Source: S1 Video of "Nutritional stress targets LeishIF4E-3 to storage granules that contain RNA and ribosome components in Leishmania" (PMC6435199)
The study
The authors grow Leishmania amazonensis promastigotes, the flagellated form that lives in the sandfly gut, in culture. They remove all nutrients, or only purines, amino acids or glucose, and examine protein synthesis, the cap-binding protein LeishIF4E-3, and the growth, viability, shape and motility of the cells.

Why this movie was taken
It is the non-starved control in a set of five motility movies; the other four show starved cultures. Mid-log, wild-type parasites (4–6 x 10^6 cells/ml) were moved to DMEM with 10% fetal calf serum, glutamine, adenine, hemin, Hepes and antibiotics, kept at 25°C for 24 h, then filmed. Single panel, live cells, phase contrast, 40x objective, inverted microscope, monochrome camera. There is no fluorescent marker; grey levels are optical contrast only. 152 frames; the frame interval and movie duration are not given, and no clock or scale bar is visible in the frames supplied.

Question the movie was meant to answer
How do promastigotes move, if at all, when grown in complete medium?

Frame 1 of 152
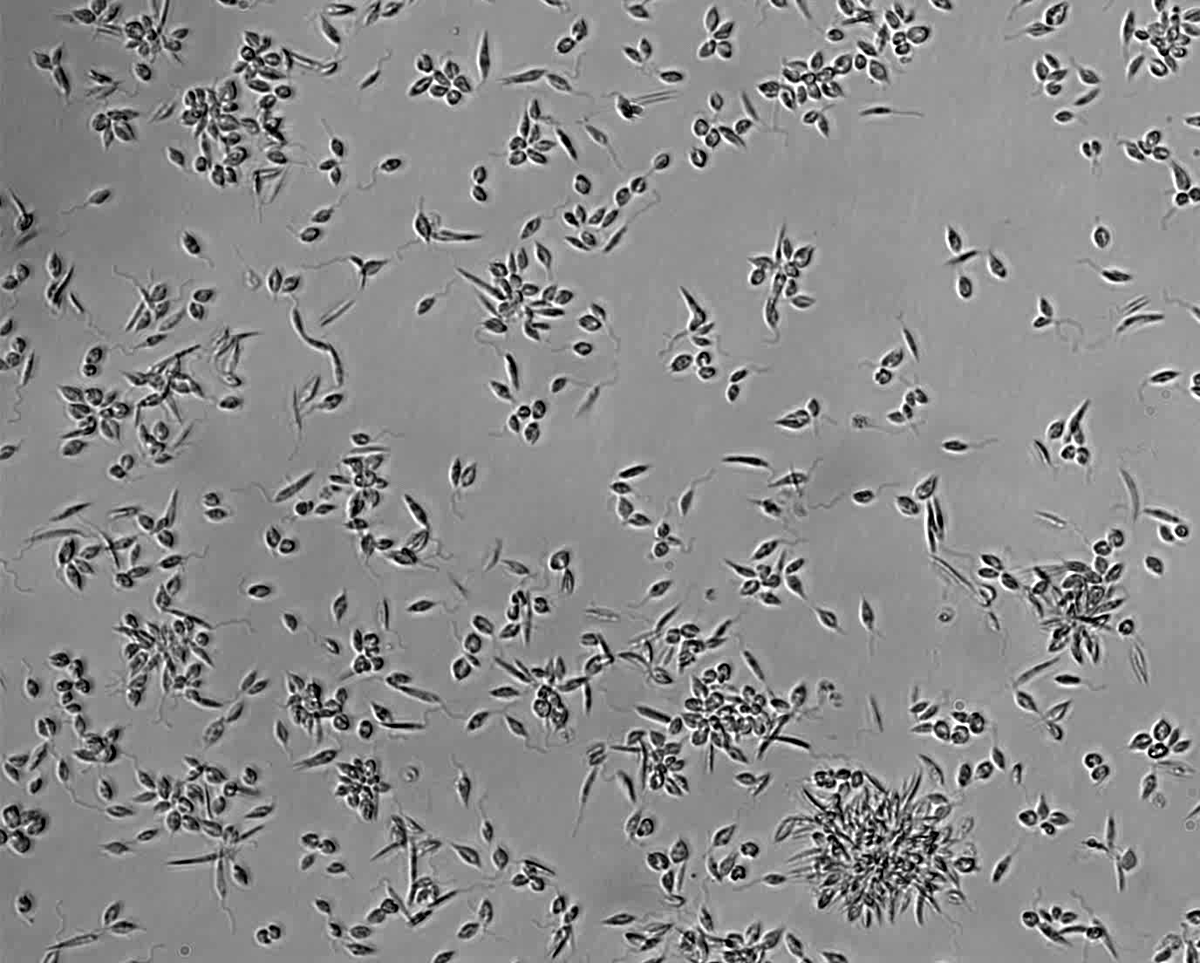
Each cell here is a Leishmania amazonensis promastigote, a spindle- or teardrop-shaped parasite held in form by a corset of microtubules beneath its membrane, with a single flagellum emerging from a pocket at its anterior end. In other work on Leishmania, dynein-driven bends that start at the flagellar tip and run toward the base pull the cell forward, flagellum first, while base-to-tip strokes reorient it. This beating consumes ATP, fuelled by glucose and amino acids, so the fed culture sets the baseline for asking what starvation does to swimming.

After 24 h in complete medium the population is dense and mixed in form. Slender cells lie among plumper, ovoid ones, and many single cells trail a long, often wavy flagellum, so the motor organelle is in place. Some closely paired bodies may be dividing, though touching neighbours would look similar. Many parasites are gathered into clusters, from small rosettes to one large aggregate with bodies radiating outward. In Leishmania rosettes generally, flagella point inward and interlock; that is probably the case here, but the crowded centres hide it. A still frame cannot show which flagella are beating; the wavy shapes are only compatible with it. The next frames should show whether single and clustered cells move differently.

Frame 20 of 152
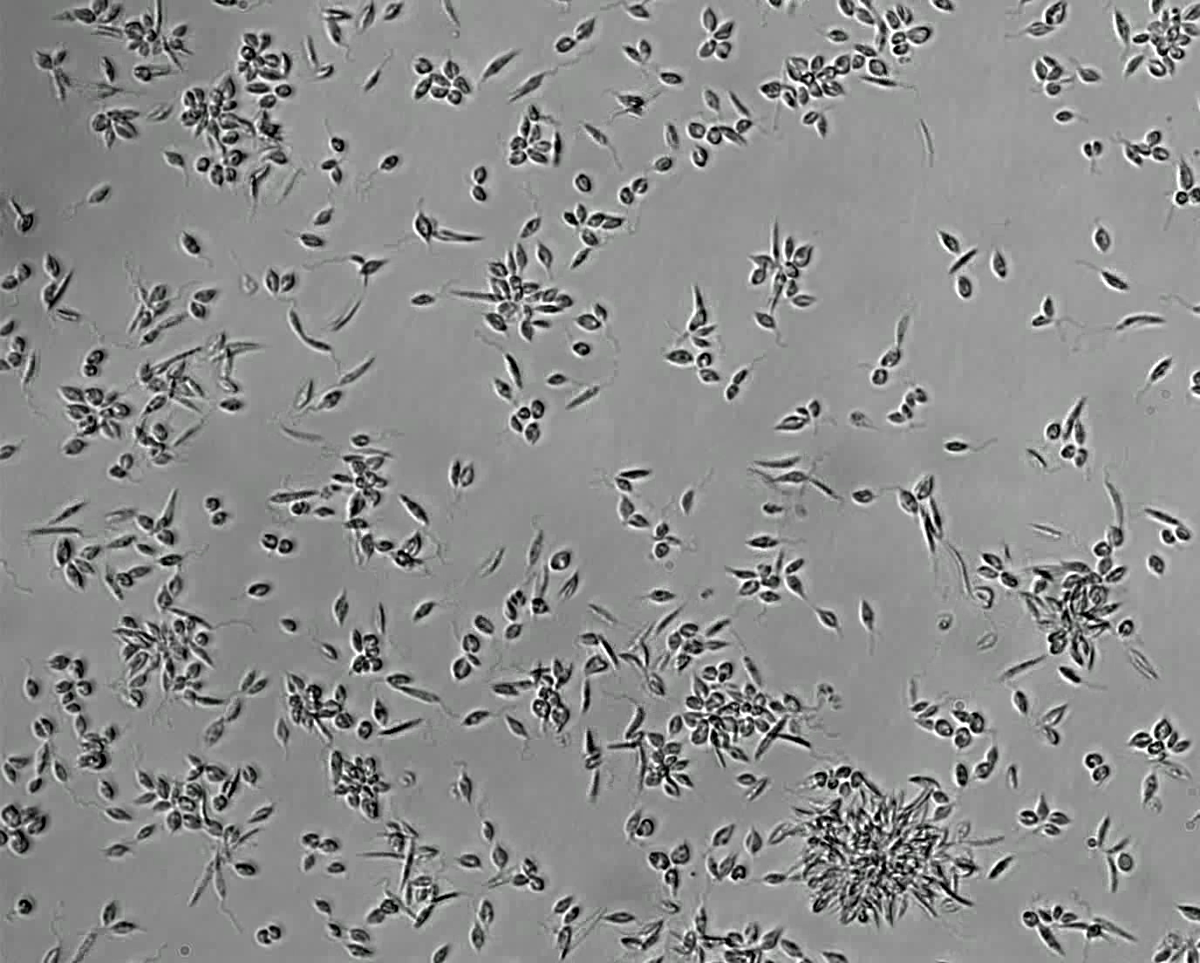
The fed culture is motile, but unevenly so: slender promastigotes do most of the moving, while many plump, ovoid cells barely shift. At upper left two cells swim straight past the clusters, each covering most of a body length per frame, and a slender cell above the large aggregate swims down to that aggregate's upper edge within the first few frames. Other slender cells swing around the small clusters. Their ovoid neighbours stay almost fixed, so flow cannot explain this; at this scale cells do not coast, and such movement needs continuing flagellar work. Several flagella change curvature while their bodies hardly move, so beating does not always yield travel. Adhesion to the dish or to other cells probably holds some in place, though weak or poorly coordinated beats would look similar.

The rosettes keep their positions, and the large aggregate has crept only a small fraction of a body length, while slender bodies at their edges reorient. That fits living cells tethered together, their pulls in different directions largely cancelling. The frame rate does not resolve which way the flagellar waves travel.

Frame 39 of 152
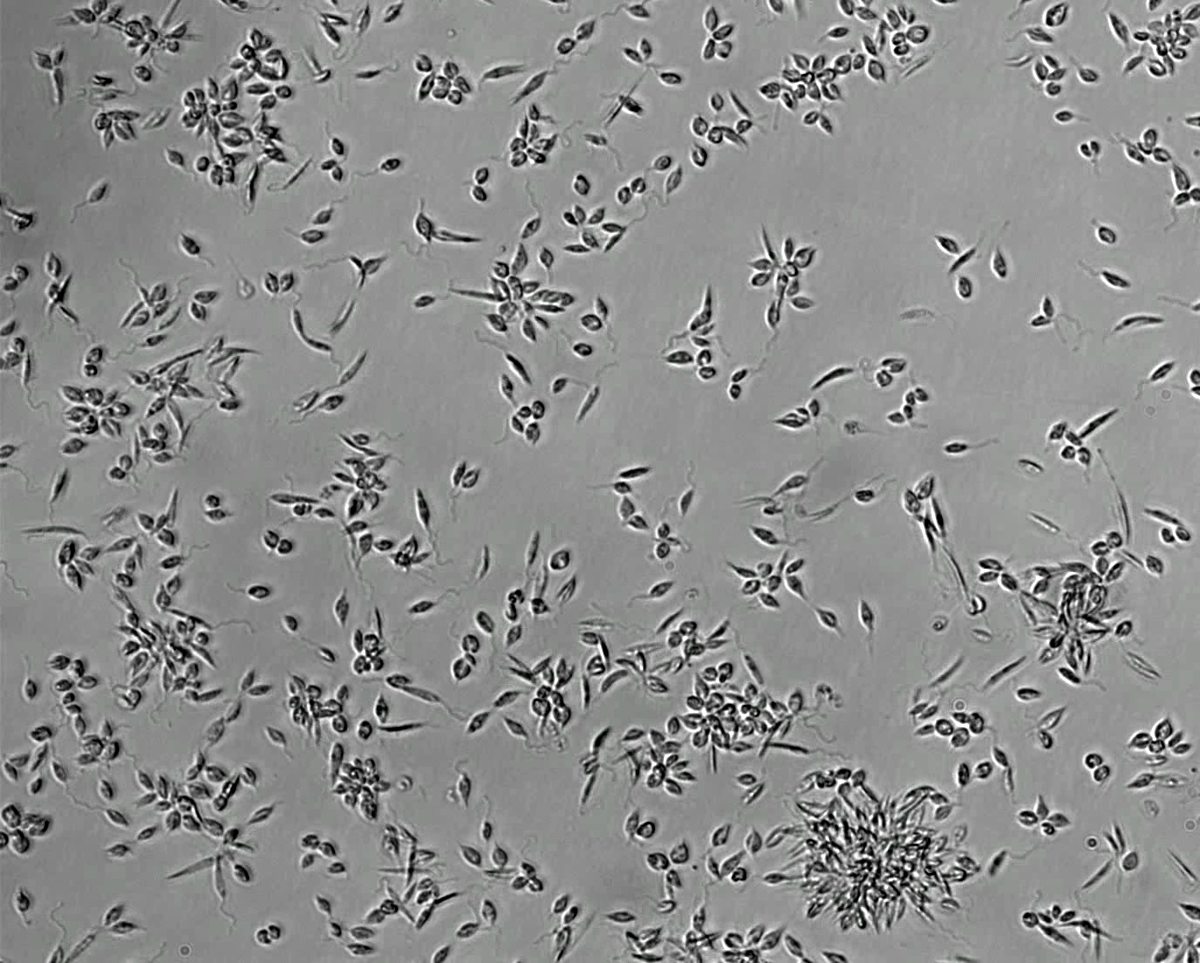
The fed culture keeps the same split: slender promastigotes travel or pivot, while most ovoid cells hold their places. The longest run is on the right, where a slender cell leaves the upper cluster and crosses the open area down toward the right-hand cluster. The clearest pivot is at a small cluster left of centre, where a slender cell tilts steeply away from its neighbours and then swings back level, without leaving. A pivot about a nearly fixed end suggests one part of the cell is held while the flagellum still works, probably by adhesion to a neighbour or to the dish. Another slender cell closes in on the same cluster from above, and one settles beside a rosette below it and stays there. Encounters like these could feed cluster growth, but brief contact would look the same.

Single ovoid cells also redraw their flagellar curves without moving, so stillness of the body does not mean a dead motor. Some cells at cluster edges wave long flagella outward, so my earlier picture of inward, interlocked flagella cannot hold for every clustered cell. The large aggregate is not fixed: it has crept about a third of a body length away from the ovoid group above it, which has stayed put, so the pulls of its members may not cancel completely.

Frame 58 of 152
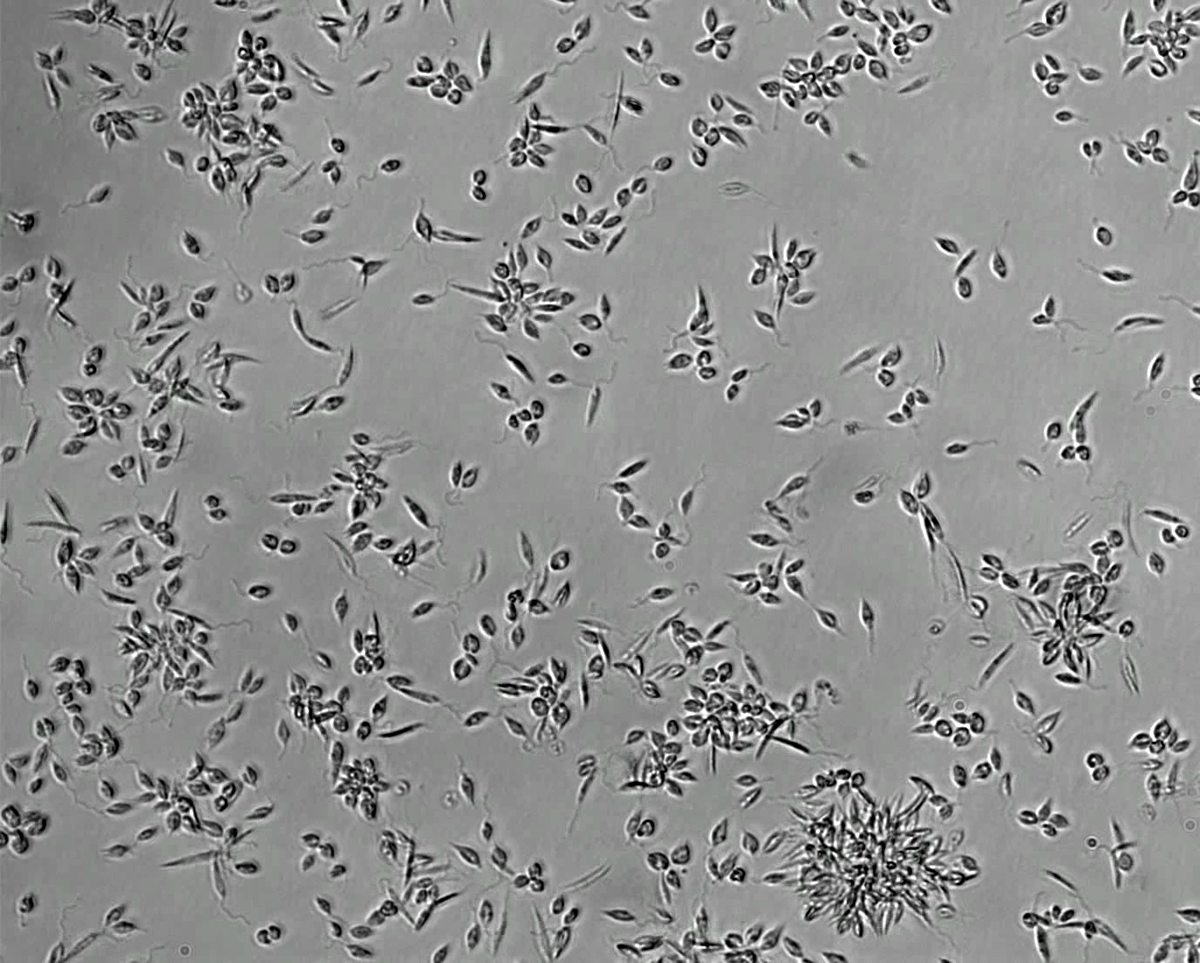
Flagellar work in the fed culture now shows two outcomes: some promastigotes swim freely, while many others pivot about a held end. Two pale, out-of-focus cells are in the open upper-centre area by the current frame, and both swam in from clusters. One slid out slowly from the small group left of the upper cluster, with its flagellum pointing ahead. The other shot from under the upper cluster within the last few frames, at about a body length per frame. Flagellum-first travel fits the pulling, tip-to-base beat known from other work (PMC7595685), though the waves themselves are not resolved. Earlier, another cell ran past an ovoid group above the large aggregate to the cluster beyond.

Pivoting is more widespread. The slender cell on a small ovoid group above the right-hand cluster swings between steep and oblique without leaving. At centre left, a slender cell swings upright, tilts back and repeats this. Such reversals point to renewed flagellar force against a tether or nearby cells rather than drift, though an attachment site is not resolved. The slender cell beside the small left-hand cluster stays while another comes and goes next to it, so contact need not mean joining.

Most paired ovoid cells stay together, which leaves division and adhesion equally open. The large aggregate keeps creeping slowly in one direction.

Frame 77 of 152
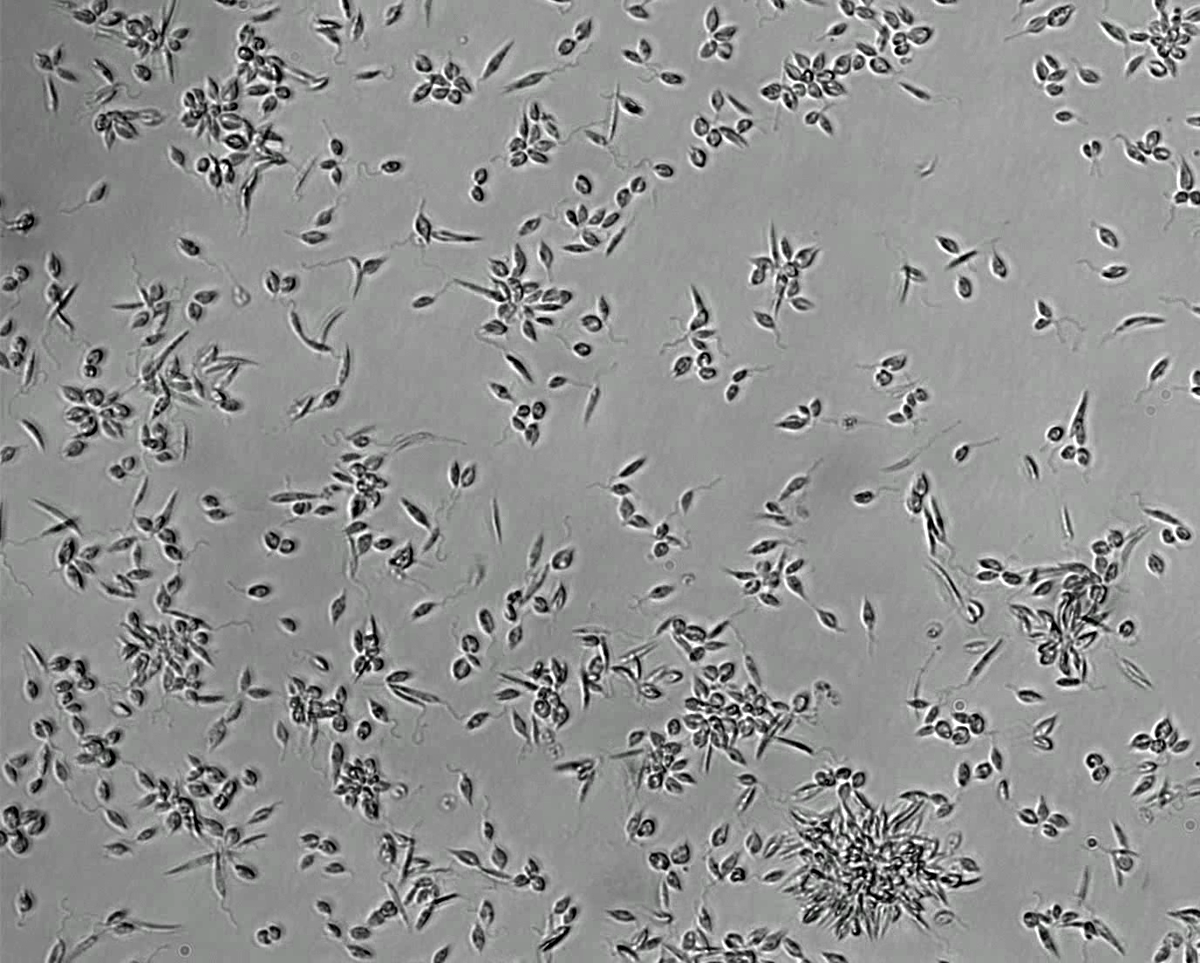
The fed promastigotes keep their flagella working, and several now travel well clear of their neighbours. The slow pale swimmer crosses the whole open upper-centre area, flagellum leading, at about a third of a body length per frame. A slender cell slides past an ovoid pair right of centre and then curves off into the open, also flagellum first. A third swims upward through the left half of the field, past two clusters. A much faster cell sweeps a curved path below the upper cluster more than once, perhaps the same individual circling. Travel with the flagellum ahead is what a pulling beat should give.

Attachment still limits others. Among the slender cells above the small left-hand cluster, bodies cross and reorient without leaving, and below the cluster to its right a slender cell keeps swinging between oblique and upright. One slender cell at the edge of the upper cluster points its flagellum outward, so it is probably held by its rear end, leaving the motor free to pull.

Contact is also reversible: a dark slender cell lying beside a small left-of-centre cluster swings out of its place, though a flagellum, probably its own, still waves nearby. Most ovoid pairs stay put and the large aggregate creeps on, with no completed division evident.

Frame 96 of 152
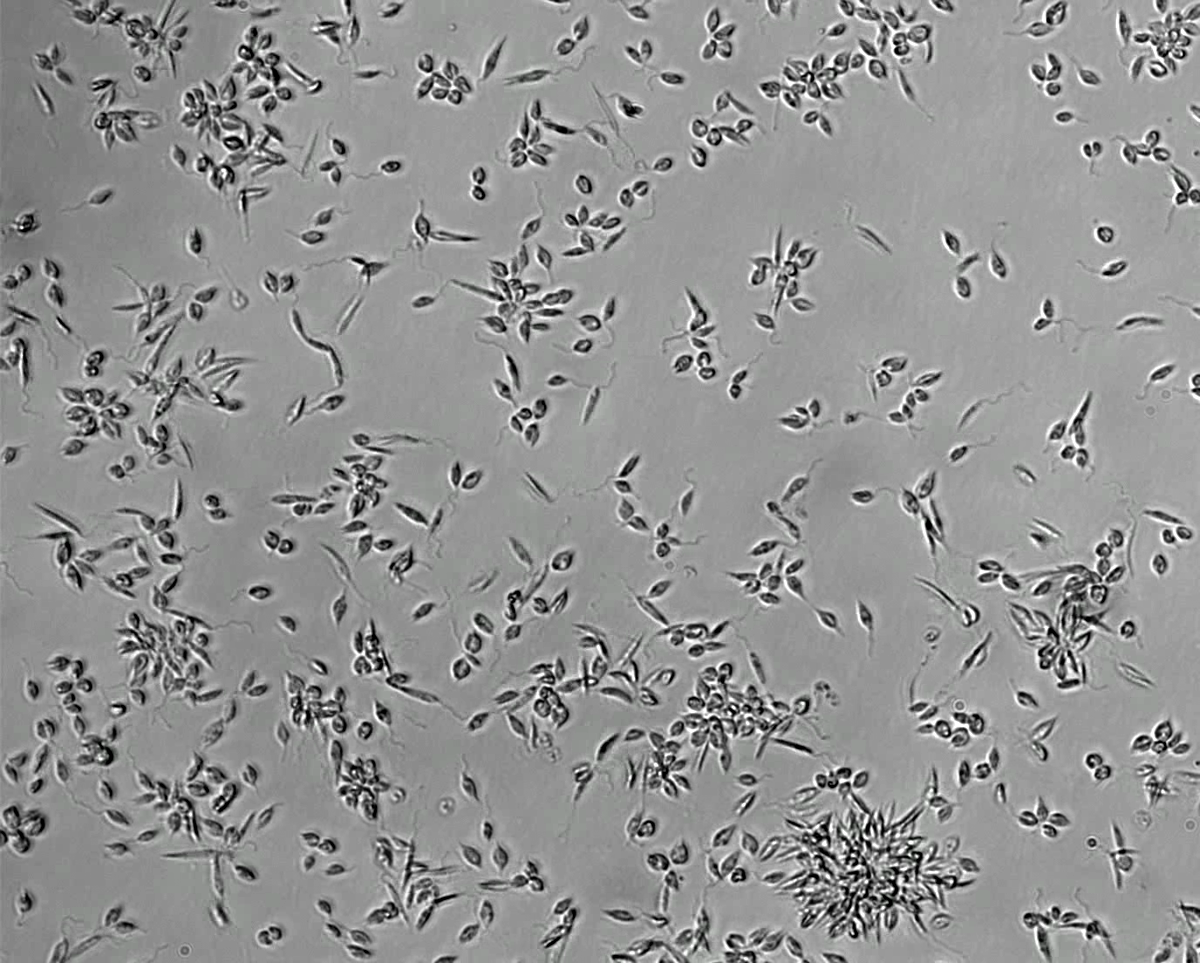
The fed promastigotes keep their motors running, but much of that work goes into turning about a hinge rather than travelling. The clearest case is at left, where a slender cell lies in line with a long, bent neighbour. It repeatedly swings its pointed rear end out and back while its flagellar end stays put beside an ovoid cell. The wavy strand that appears between the two is a flagellum reaching from the bent neighbour to the hinge. So this cell is held at its flagellar end, probably by tangled or adhering flagella. The bent neighbour is the better candidate for late division: it narrows in the middle and carries a flagellum at each outer end, and in other work *Leishmania* daughters divide from the flagellar end and stay joined longest at their rear tips (PMC10927142). It does not separate.

In the open upper-right area a slender cell moves gradually away from a small ovoid group, flagellum ahead. The swimmer that crossed the upper centre passes it in the opposite direction and stops beside that same group. The cell swimming up the left half slows and turns, while others enter from the left edge. The slender group at the far left keeps fanning out and regrouping.

Most ovoid pairs hold their places, and the large aggregate has now crept about one ovoid body length. Tethering accounts for much of the limited travel better than loss of flagellar activity, though weak beating in some ovoid cells remains possible.

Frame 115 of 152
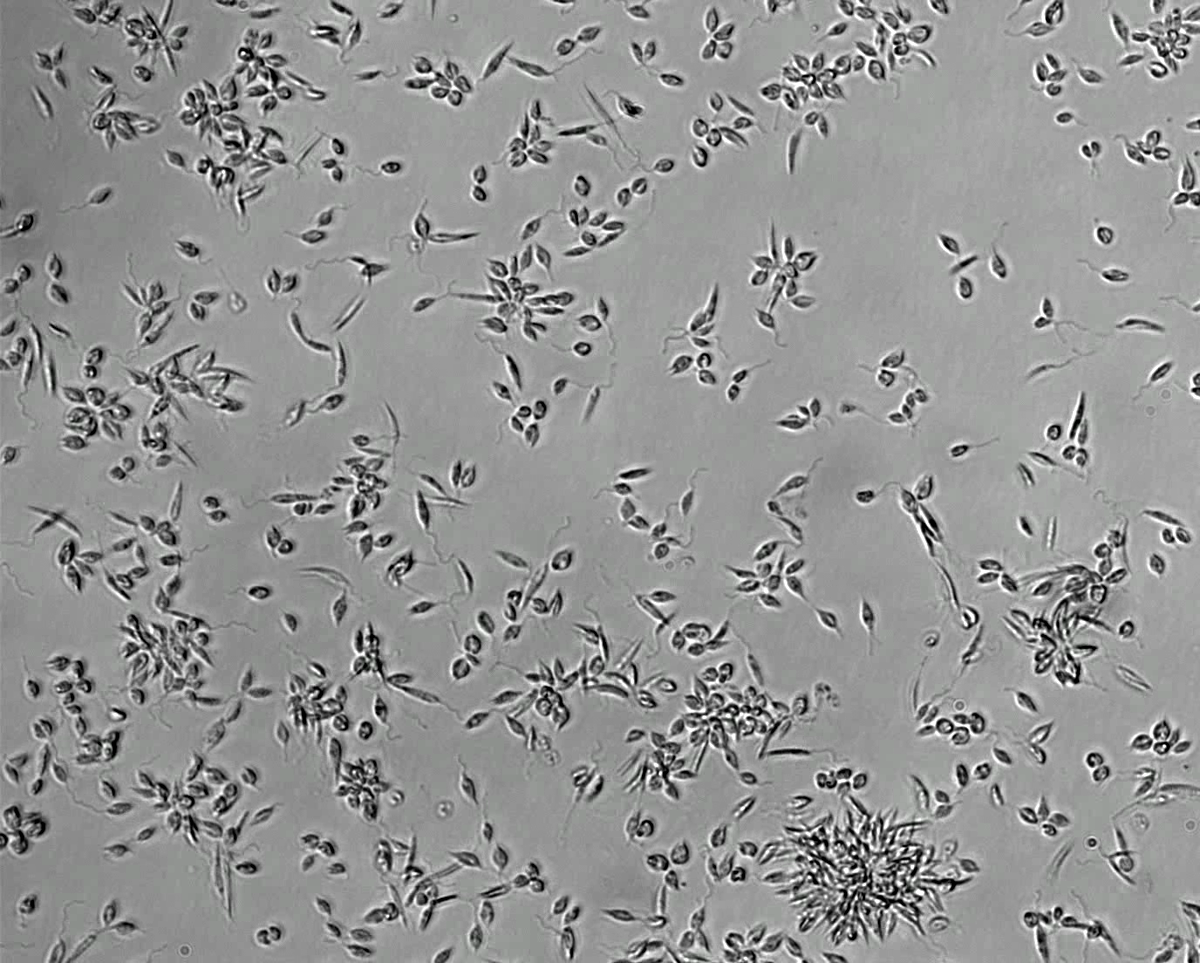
The fed promastigotes again turn flagellar force into both travel and hinged turning. The slender cell crossing the open upper-right area keeps going the same way, its wavy flagellum leading, until it reaches the edge of the upper cluster, having covered about four body lengths since the previous note. The swimmer that had paused beside the small ovoid group leaves it and runs on to the right-hand cells, and a third creeps rightward more slowly. A pale, faster cell again sweeps the curve below the upper cluster. Such persistence suggests coordinated beating without a tether. At left centre the swimmer that had slowed turns round and comes back to the cells it had passed, so travel need not be straight.

Elsewhere, two slender cells show how a swimmer becomes a pivot. One above the left-centre cluster swings from nearly level to upright and stays there. Another, below that cluster, comes up against the tip of an ovoid neighbour during this interval and then tips from steep to almost level. In both, the flagellum leaves from the end that hardly moves and the pointed rear sweeps round, so contact at the flagellar end is probably the hinge. The second began from separate cells, so it is adhesion or entanglement, not late division.

The slender cell at left keeps swinging beside its bent neighbour and realigning, with a flagellum still bridging them. Most ovoid groups stay in place; the large aggregate creeps on.

